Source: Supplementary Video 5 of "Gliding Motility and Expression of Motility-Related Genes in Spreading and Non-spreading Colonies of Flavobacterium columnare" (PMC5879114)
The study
F. columnare is a fish-pathogenic bacterium that forms rhizoid (Rz), rough (R) and soft (S) colony types. The authors image cells of the three types at low and high nutrient levels and measure expression of genes linked to gliding motility and the type IX secretion system.

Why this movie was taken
It belongs to a set comparing the colony types at two nutrient levels. It shows strain B067, type R, with low-nutrient (0.5xN) Shieh agar, in which peptone and yeast extract are halved. A few microlitres of overnight culture were placed between the chamber bottom and an agar layer, grown overnight at room temperature, and the colony edge was imaged. Single panel, greyscale; no fluorescent marker is described. Confocal microscope, 488 nm laser, 60x water objective. Playback is sped up 4 times; the frame interval is not given and no clock is printed. Scale bar (black) 10 µm.

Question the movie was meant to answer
How, if at all, do individual R-type cells move and arrange themselves relative to one another under low-nutrient agar?

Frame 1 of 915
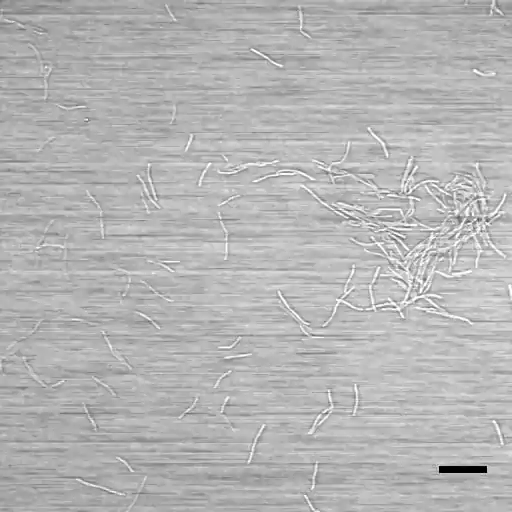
These are cells of Flavobacterium columnare, a long, thin, flexible rod that has no flagella and moves by gliding over surfaces. In better-studied flavobacteria, a motor in the cell envelope powered by the proton gradient drives adhesins such as SprB along the cell surface. When these adhesins grip a substrate, the cell slides forward, usually along its long axis. The type IX secretion system exports the adhesins, so secretion and motility are coupled. The movie tests whether R-type cells at the colony edge use this machinery with peptone and yeast extract halved, and whether they travel alone or in groups.

At the start the population is split. Many cells, mostly about 4 to 10 µm long, lie singly or in pairs with no shared orientation, while others have gathered into a loose raft, crossing one another at its dense end and running side by side in strands that extend from it. Contact between neighbours therefore seems to favour partial alignment, though growth in place could also produce it. Several rods bend sharply partway along, probably daughter cells still joined end to end after division. One frame cannot show gliding; the gaps between cells do leave room for it.

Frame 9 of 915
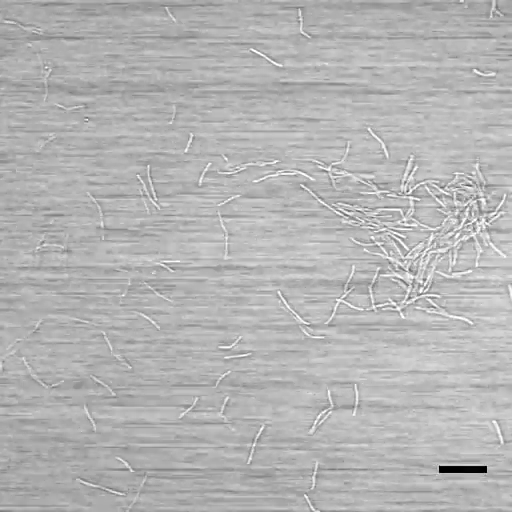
Most of the cells stay put over this short interval. The isolated rods keep their positions, headings and bends, and the raft keeps both its crossed dense end and its aligned strands, so the population is neither spreading nor gathering. The overlapping pairs in the raft's upper strand, where cells could glide along one another, keep both their free tips and their overlaps in place, so contact with an aligned neighbour is not setting off any sliding.

The stillness of the single cells, despite the open space around them, suggests that they are held by adhesion or pressed between agar and glass, or that their motors are not producing net travel. So few frames cannot separate these explanations or show that motility is off. Some faint cells far from the raft lose contrast where they lie, which is not evidence that they have left.

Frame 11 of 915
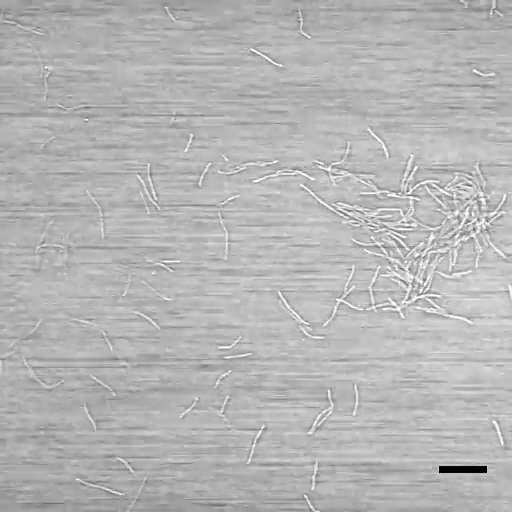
The R-type cells are still holding their arrangement, with no gliding that I can resolve over these two frames. In the raft, the aligned strands keep their spacing and the crossed rods keep their contact points. The sharply bent rods also hold their angles, so neighbours are neither sliding past one another nor being pulled into new alignment.

Several thin, lone cells far from the raft change in visibility without leaving their places; scan noise explains this better than travel or wobble. The raft and the single cells stay put alike, so crowding alone probably does not account for the stillness. Adhesion or confinement under the agar remains possible, but the interval is too short to call the cells non-motile.

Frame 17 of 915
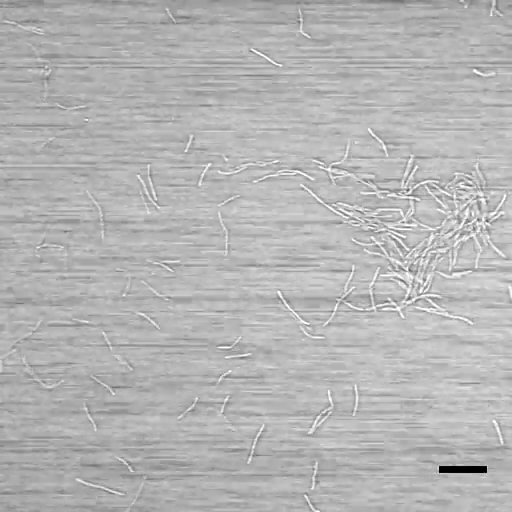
The R-type cells still do not glide, and this holds for the rods with the most room to move. Between the raft and the scattered cells, a long bent rod lies end to end with a shorter, angled partner; the gap of about 1 µm between them stays the same. The far end of the long rod looks shorter in the last frame, but its facing end has not advanced, and gliding would carry both ends along, so this is most likely a tip lost in scan noise. Two cells lying end to end in this way could be daughters that stayed close after division, although one could also have come to rest beside the other.

The raft keeps its crossings and aligned strands, so its cells are not visibly rearranging. A faint lone rod in the open space above the raft's level is visible and then lost, without any path of departure.

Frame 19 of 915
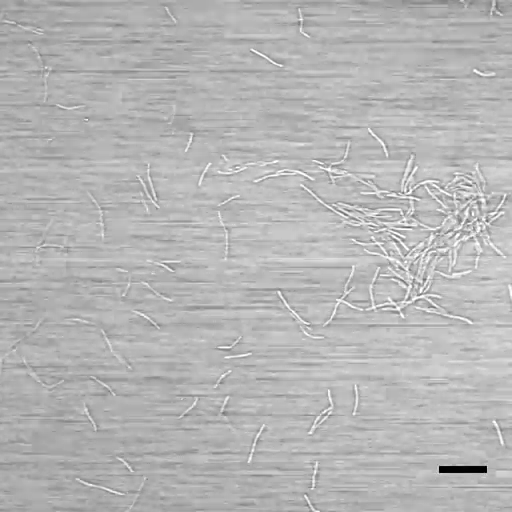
The R-type cells make no progress over this interval. The long bent rod keeps its gap from its shorter, angled partner, and its far end is clear again at its earlier place, so the cell has neither advanced nor reversed. Gliding flavobacteria are known to reverse, but a reversal needs a movement first, and none can be measured here.

At the raft's lower edge, the crossed rods, the bent cell and the outward-pointing strand keep their contacts and angles, as do the paired cells and single rods in the open space beyond it. These neighbours are not sliding along one another here. Some faint cells among the scattered ones become more or less distinct in place, which shows changing contrast rather than movement.

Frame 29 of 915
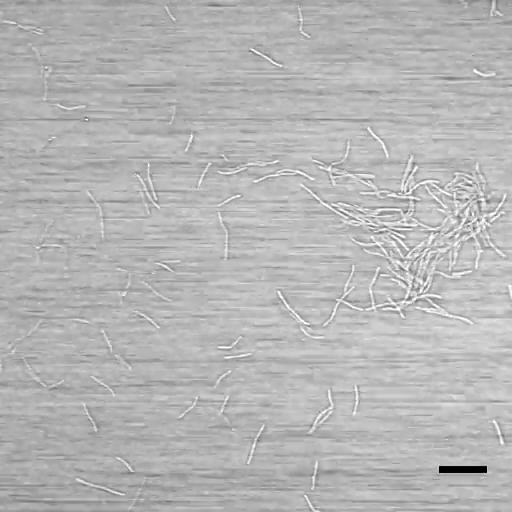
The R-type cells remain parked, with no gliding in the raft or among the scattered rods. The long bent rod and its shorter angled partner hold their gap and headings. The field itself is steady over this interval, so no drift is hiding movement of the cells or imitating it.

The raft keeps its aligned strands and crossings, including the pairs along its upper extension, so contact is not setting off visible sliding or realignment. A very short profile beside that extension stays on one spot, and its outline varies only from frame to frame; it may be a short cell, or a longer one seen partly end-on, but it does not swing or travel. Whether the motors are idle or the adhesins simply gain no traction cannot be told from stillness alone.

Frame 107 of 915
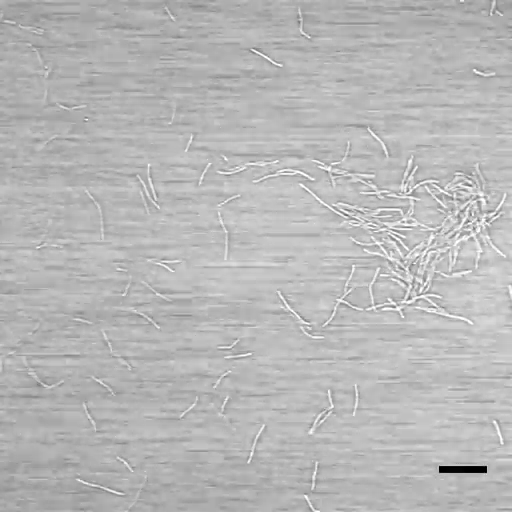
The R-type cells stay parked through a stretch several times longer than any so far, which makes a brief pause between glides a less likely explanation. The raft keeps its crossings, aligned strands and outward-pointing tips, and the bent rod with its shorter partner keeps its gap. Contact is therefore not producing visible sliding or realignment, and single cells with open space around them do not travel either.

Among the scattered cells, the V-shaped pair keeps both its opening angle and the positions of its outer ends, so its members are neither growing measurably nor pivoting about their meeting point. Faint rods farther from the raft lose and regain contrast in place. Firm adhesion or confinement under the agar fits this stillness, but inactive motors or poorly displayed adhesins would look the same.

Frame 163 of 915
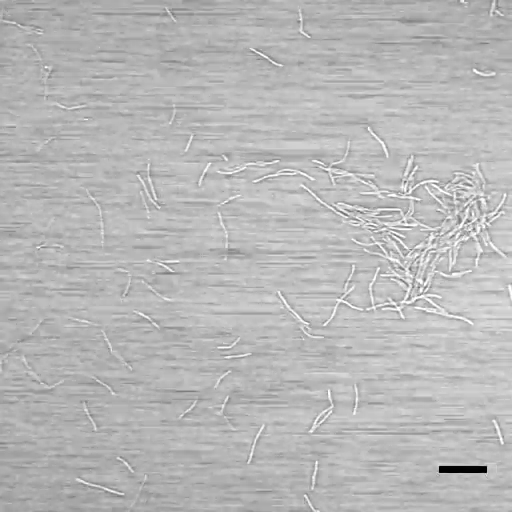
The R-type cells still make no net progress, alone or in the raft, and they now also show no clear pivoting or flexing. In F. johnsoniae, a cell tethered to glass through its SprB adhesin rotates about the attachment point (PMC12239597), so working motors on loosely held cells should show as swinging. Here the three rods lying side by side, the V-shaped pair and the sharply bent cells keep their angles, and the raft keeps its crossings and strands. That argues mildly against working motors on loosely tethered cells. It fits better with cells held along much of their length by adhesion or the agar, or with inactive motors.

A faint lone rod beyond the raft's upper extension nearly vanishes midway, then reappears in the same place and orientation, so it had lost contrast rather than left. A few faint rods nearby seem about 1 µm longer at one tip, but this is within the scan flicker, so I see no convincing growth or division.

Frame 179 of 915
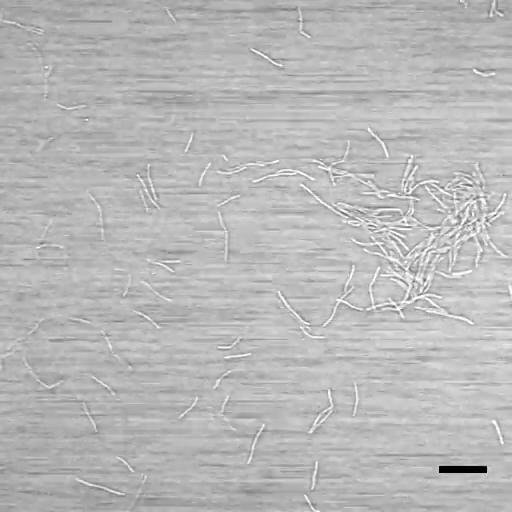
The R-type cells remain parked, and neither the raft nor the scattered rods show net gliding or realignment. The strands of the raft's upper extension keep their overlaps, and the bent rod still lies apart from its shorter partner. Because gliding would carry a whole cell along and change these spacings, the unchanged contacts suggest that neighbours are not pulling or pushing one another measurably.

The faint lone rod beyond the upper extension again comes and goes in one place, clearest midway and almost lost at the end, so its latest disappearance is not evidence of departure. A faint rod near the far scattered cells likewise becomes more distinct where it already lay. These thin cells probably sit near the limit of focus, whereas the raft stays clear throughout. This adds no support for active motility, but cannot separate idle motors from cells held by adhesion or agar.

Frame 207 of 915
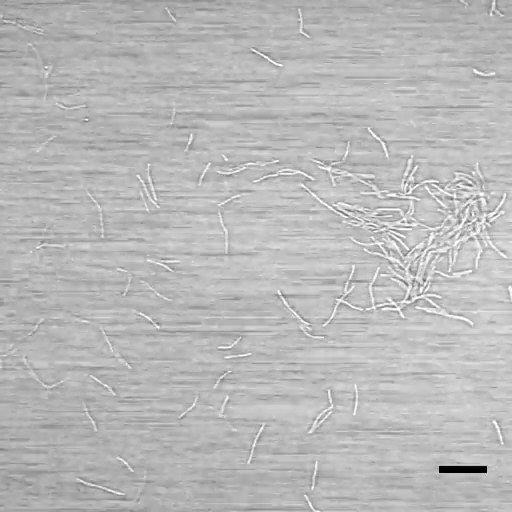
The R-type population still goes nowhere, and no single cell breaks the pattern. The long bent rod looks shorter in the last frame because a dark scan streak crosses its far end, but its other end, its bend and the gap of about 1 µm to its shorter, angled partner are where they were. A glide would carry both ends and the bend along together, so this is not even a short stroke. The cell therefore gives no sign of a motor that advances and reverses.

The raft keeps its strands and crossings, and the three-rod group beyond its lower edge keeps its angles, so neighbours are not pulling on one another either. The faint lone rod beyond the upper extension is visible again in its old place and orientation, so it had not left.

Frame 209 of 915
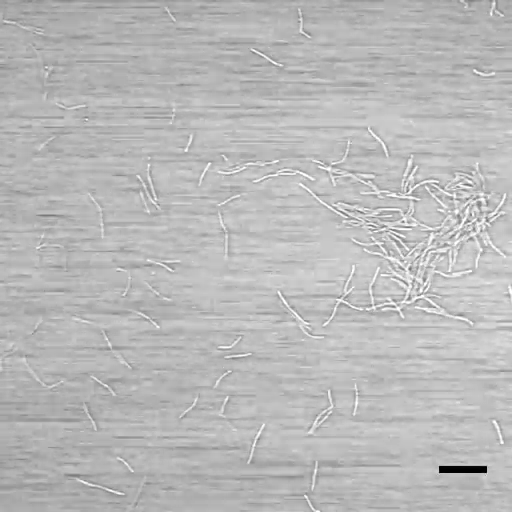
The R-type cells stay parked, and the long bent rod shows its full length again without having moved. Its far end reappears about 1 µm farther out as the scan streak over it clears, while its facing end, its bend and the gap to its shorter partner stay fixed. Growth could not add that much within a frame or two, and a glide should have carried the whole cell.

Several unconnected faint rods also show slightly longer or clearer tips where they lie, which fits changing contrast better than coordinated movement. The raft keeps its crossings, aligned strands and overlapping pairs, so contact still produces no visible sliding. Whether adhesion, agar confinement or idle motors hold the cells remains open.

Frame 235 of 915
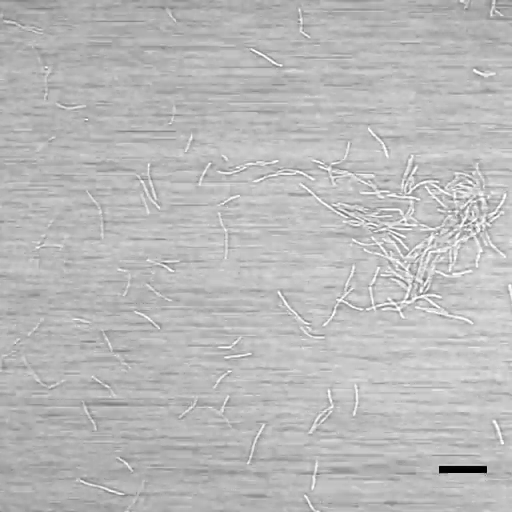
The R-type cells still make no progress. The long bent rod and its shorter, angled partner keep a gap of about 1 µm, with the bend between the rod's two arms at the same place and angle. Two cells lying this close end to end, one of them free along its sides, would separate or overlap if either were gliding; they do neither.

The raft keeps its crossings, its single-file upper extension and its projecting rods, so alignment is being maintained without visible sliding. Among the scattered cells, faint rods gain or lose visible length from frame to frame, including one beside a small V-shaped pair, but their positions and headings hold and none follows a path. These changes are within the scan noise on thin cells, so they support neither active motors nor cells wobbling on a partial attachment.

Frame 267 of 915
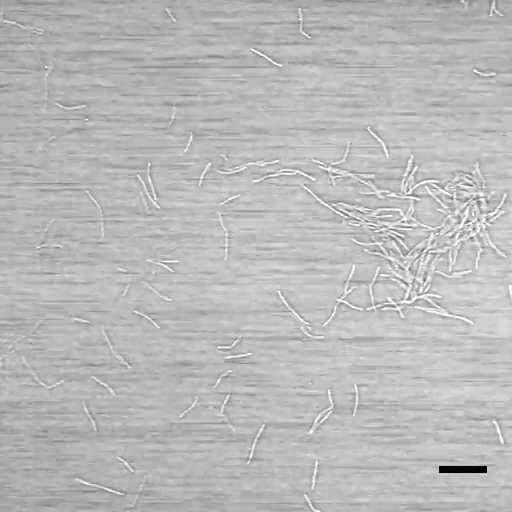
The R-type cells remain parked, and the cells best placed to show contact-driven gliding do nothing visible. Just below the raft, a long rod and its curved partner keep the same overlap, and the joined group beyond them keeps its angles while the single rod beside it stays put. Even a slow glide in one direction should have added up to a visible offset by now, so any motor activity here is producing no lasting displacement. The long bent rod also keeps its gap from its partner.

Visible change is confined mainly to faint cells far from the raft. A hooked profile there now looks like two separate pieces, and a nearby rod breaks into fine parallel lines. Scan noise crossing thin, low-contrast cells explains this better than division or movement, since the visible parts remain in place. Adhesion, agar confinement and inactive motors all remain possible.

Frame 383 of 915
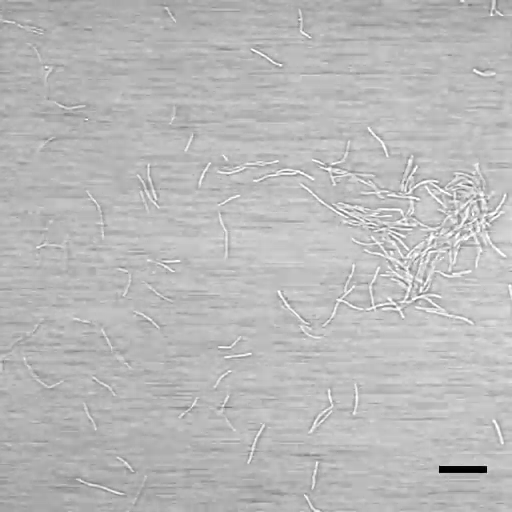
The R-type cells stay parked through this longer interval, with no net gliding in the raft or among the scattered rods. The raft keeps its crossings and strands, and the side-by-side trio and V-shaped pairs keep their angles, so neighbours still cause no visible sliding or realignment. The long bent rod and its shorter partner keep a gap of about 1 µm throughout. The clearly visible rods that project from the raft also keep their free tips in place, to within a fraction of a micrometre, so cells at the raft's margin are neither leaving it nor being drawn in.

The hooked profile that had looked like two pieces is continuous again, and the rod that had broken into parallel lines is sharper, so neither cell had divided. I see no convincing growth either. The spacing is therefore stable, but idle motors and cells held by adhesion or agar remain indistinguishable.

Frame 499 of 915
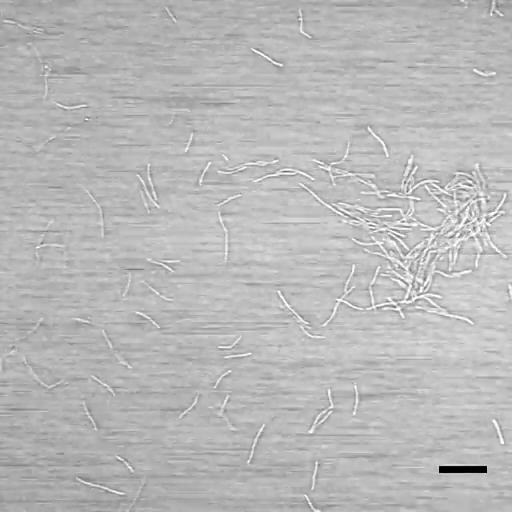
The R-type cells remain parked past the midpoint of the movie, so any motor activity is still producing no lasting displacement. Just below the raft, the long rod and its curved partner keep their overlap, and the joined three-rod group and the single rod beside it keep their angles and spacing. The raft's crossings and projecting strands also hold. Neighbours are therefore neither sliding along one another nor being recruited into or released from the raft, and its partial alignment was probably set before recording began, by growth in place or earlier movement.

The long bent rod keeps both its ends and the gap to its partner. Farther out, one hooked cell loses its short arm in the last frame, where a dark scan streak lies beside it, so the arm is probably masked rather than gone. I see no convincing elongation or division, but without a known frame interval that cannot tell slow growth from a short recording.

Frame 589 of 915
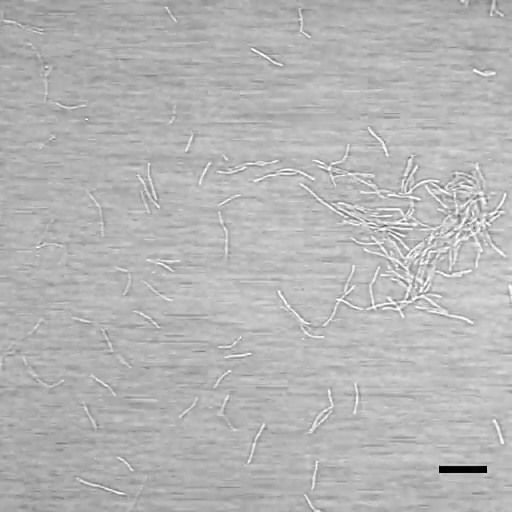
The R-type cells remain parked, with no net gliding in the raft or among the scattered rods. The long bent rod keeps its gap from its shorter partner, and the overlapping pairs in the raft's upper extension neither slide past each other nor separate. Because this file of cells has open space on both sides, crowding cannot be what holds it. Adhesion, pressure from the agar or inactive motors remain the likely explanations.

Near the scattered V-shaped pair, a faint rod shows its short bent arm again, at the same place and angle as before it was masked. It is a bent cell, or two daughters still joined or lying end to end, and the angle between its arms is stable, so it is neither swinging nor growing a new arm. In the crowded middle of the raft, one end of a short rod becomes easier to tell from its neighbour's tip, by roughly half a micrometre, while its other end stays fixed. Slight flexing there is possible, but overlapping contrast is as likely, and gliding would have moved both ends.

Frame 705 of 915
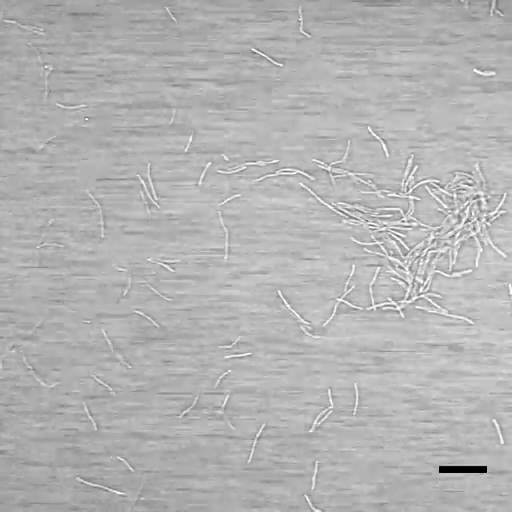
The R-type cells remain parked, and none visibly joins or leaves the raft. The raft keeps its crossings and strands, the long rod below it keeps its contact with its curved partner, and the small angled cell and straight rod farther out keep their spacing. The curved partner's free tip looks slightly shorter at the end, but its contact point does not shift, so this is more likely weak contrast than sliding.

Faint cells again change only in visible length. The bent arm beside the scattered V-shaped pair is now less clearly joined to its cell but keeps its place and angle, so it has neither swung nor separated. A faint rod near the far edge almost disappears with no path of departure.

This stillness cannot be blamed on halved nutrients from this movie alone. It needs the same strain at the higher nutrient level, since adhesion, agar confinement and idle motors all still fit. In earlier electron microscopy of this strain, rough-type cells also lay scattered on glass without organised structure, and the type is described as highly adherent (PMC4094633), which makes adhesion plausible here.

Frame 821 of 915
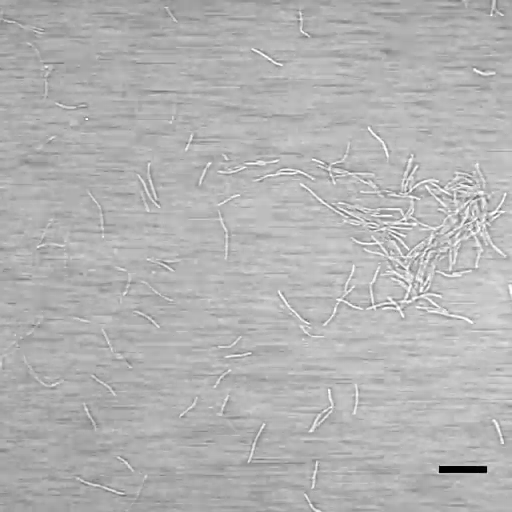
The R-type cells remain parked late in the movie, with no lasting displacement in the raft or among the scattered rods. The raft keeps its crossings and projecting strands. The long rod below it stays in contact with its curved partner, whose free tip is again visible to about its former extent. That reversal supports my reading that the tip had only lost contrast, since neither cell slid along the other.

Farther out, a bent cell or end-to-end pair shows the same thing. Its faint lower arm almost disappears, returns along the same line, then fades again while its upper arm stays put. The arm is thin and near the noise, so it drops out for a frame or two at a time; a swing should have changed its angle, and departure should not have restored it in place. The joined three-rod group nearby holds its angles, so I see neither division nor separation. Adhesion, agar confinement and idle motors still cannot be told apart.

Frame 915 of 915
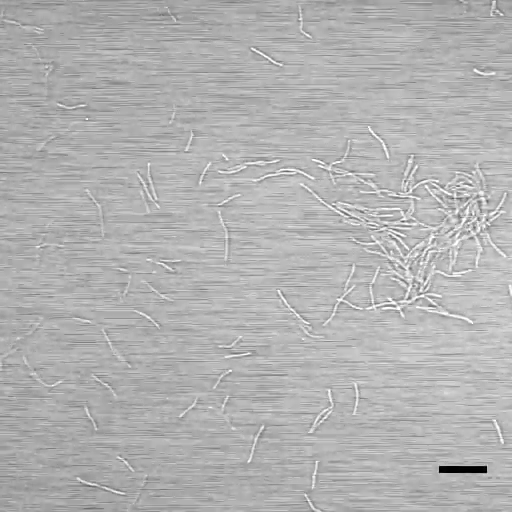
The R-type cells end the movie still parked, so the recording shows no gliding by single cells or by neighbours in contact. The raft keeps its crossings and strands. The long rod below it still touches its curved partner, the joined three-rod group holds its angles, and the long bent rod still lies about 1 µm from its shorter partner. Clearly visible cells have shifted by no more than about 0.2 µm, and their angles have not changed measurably.

The faint lower arm of the bent cell or end-to-end pair flickers and is visible again along its old line, and the lone rod beyond the raft's upper extension is back in place, so neither had swung away or departed.

The local alignment therefore probably formed overnight, through growth in place or earlier gliding, and then persisted. Stillness does not show that the gliding or secretion machinery is missing: idle motors, adhesins without traction and cells held by adhesion or agar would look alike. Without the frame interval, very slow movement also cannot be excluded.

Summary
Flavobacterium columnare has no flagella. In better-studied flavobacteria, an envelope motor driven by the proton gradient moves adhesins exported by the type IX secretion system along the cell surface, and grip on a substrate turns this into gliding (PMC8986121). Here the R-type cells showed no gliding at all that could be measured. At frame 1, single rods, pairs and a raft with crossed and aligned cells were already in place, and the same cells kept their positions, angles and contacts at frames 29, 207, 499 and 915: clearly visible cells shifted by no more than about 0.2 µm, and isolated cells and groups turned by less than about 1 degree. The long bent rod and its shorter partner stayed about 1 µm apart throughout; apparent shortening of its tip, as at frames 17 and 207, came from scan noise and did not involve its other end. Faint cells lost and regained visible length in place, mostly from one frame to the next, which fits scan noise better than tilting or travel. The only gradual change was in the crowded middle of the raft, where one rod end became more distinct by about half a micrometre; this is too small and too overlapped to call movement. I saw no convincing division, elongation, joining or departure. The arrangement probably formed overnight and then persisted, with cells held by adhesion or agar, or with motors idle or lacking traction.

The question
In this field, individual R-type cells do not travel, and neighbours do not slide along, recruit or release one another. They lie scattered as singles and small groups, or in a loose raft with side-by-side strands and a crossed dense end. Comparing frames 1, 207, 499 and 915 shows this best; the long rod touching its curved partner below the raft is a clear reference. The movie answers clearly for movement and arrangement over its duration, but only partly overall. It does not show how the raft formed or why cells are still. Halved nutrients are unlikely to be the whole cause, because R-type cells in the companion movie on high-nutrient agar (Video 6) also stayed put, whereas S-type cells on low-nutrient agar (Video 7) slid along one another in a recording with nearly the same number of frames. Each is a single field. With an unknown frame interval, very slow movement is not excluded.

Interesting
First, the cells showed no pivoting or flipping, even when isolated. In the companion movie of Rz cells at low nutrients (Video 1), single cells change heading while staying near one place, and F. johnsoniae cells tethered by SprB rotate (PMC12239597), so these R cells may be held along much of their length or have inactive motors. Earlier work on this strain calls the rough type highly adherent and probably lacking gliding, while warning that a non-spreading colony need not mean lost motility (PMC4094633). I am confident of the absence, unsure of the cause. Tracking adhesins with labelled antibodies, and imaging the cells in liquid on glass, would separate these.

Second, sharp bends and end-to-end pairs kept their angles from frame 1 to 915. They may be daughters that stay joined after division, or single kinked cells. I am confident of the persistence only. A membrane dye would show septa, and time-lapse imaging from inoculation would show their origin.

Third, raft and scattered cells coexisted without visible exchange. Rafts may be clonal clusters grown in place, or earlier gatherings now stuck; this is a guess. Mixing two differently labelled R-type populations before inoculation would help: single-label rafts favour growth, mixed rafts favour gathering.

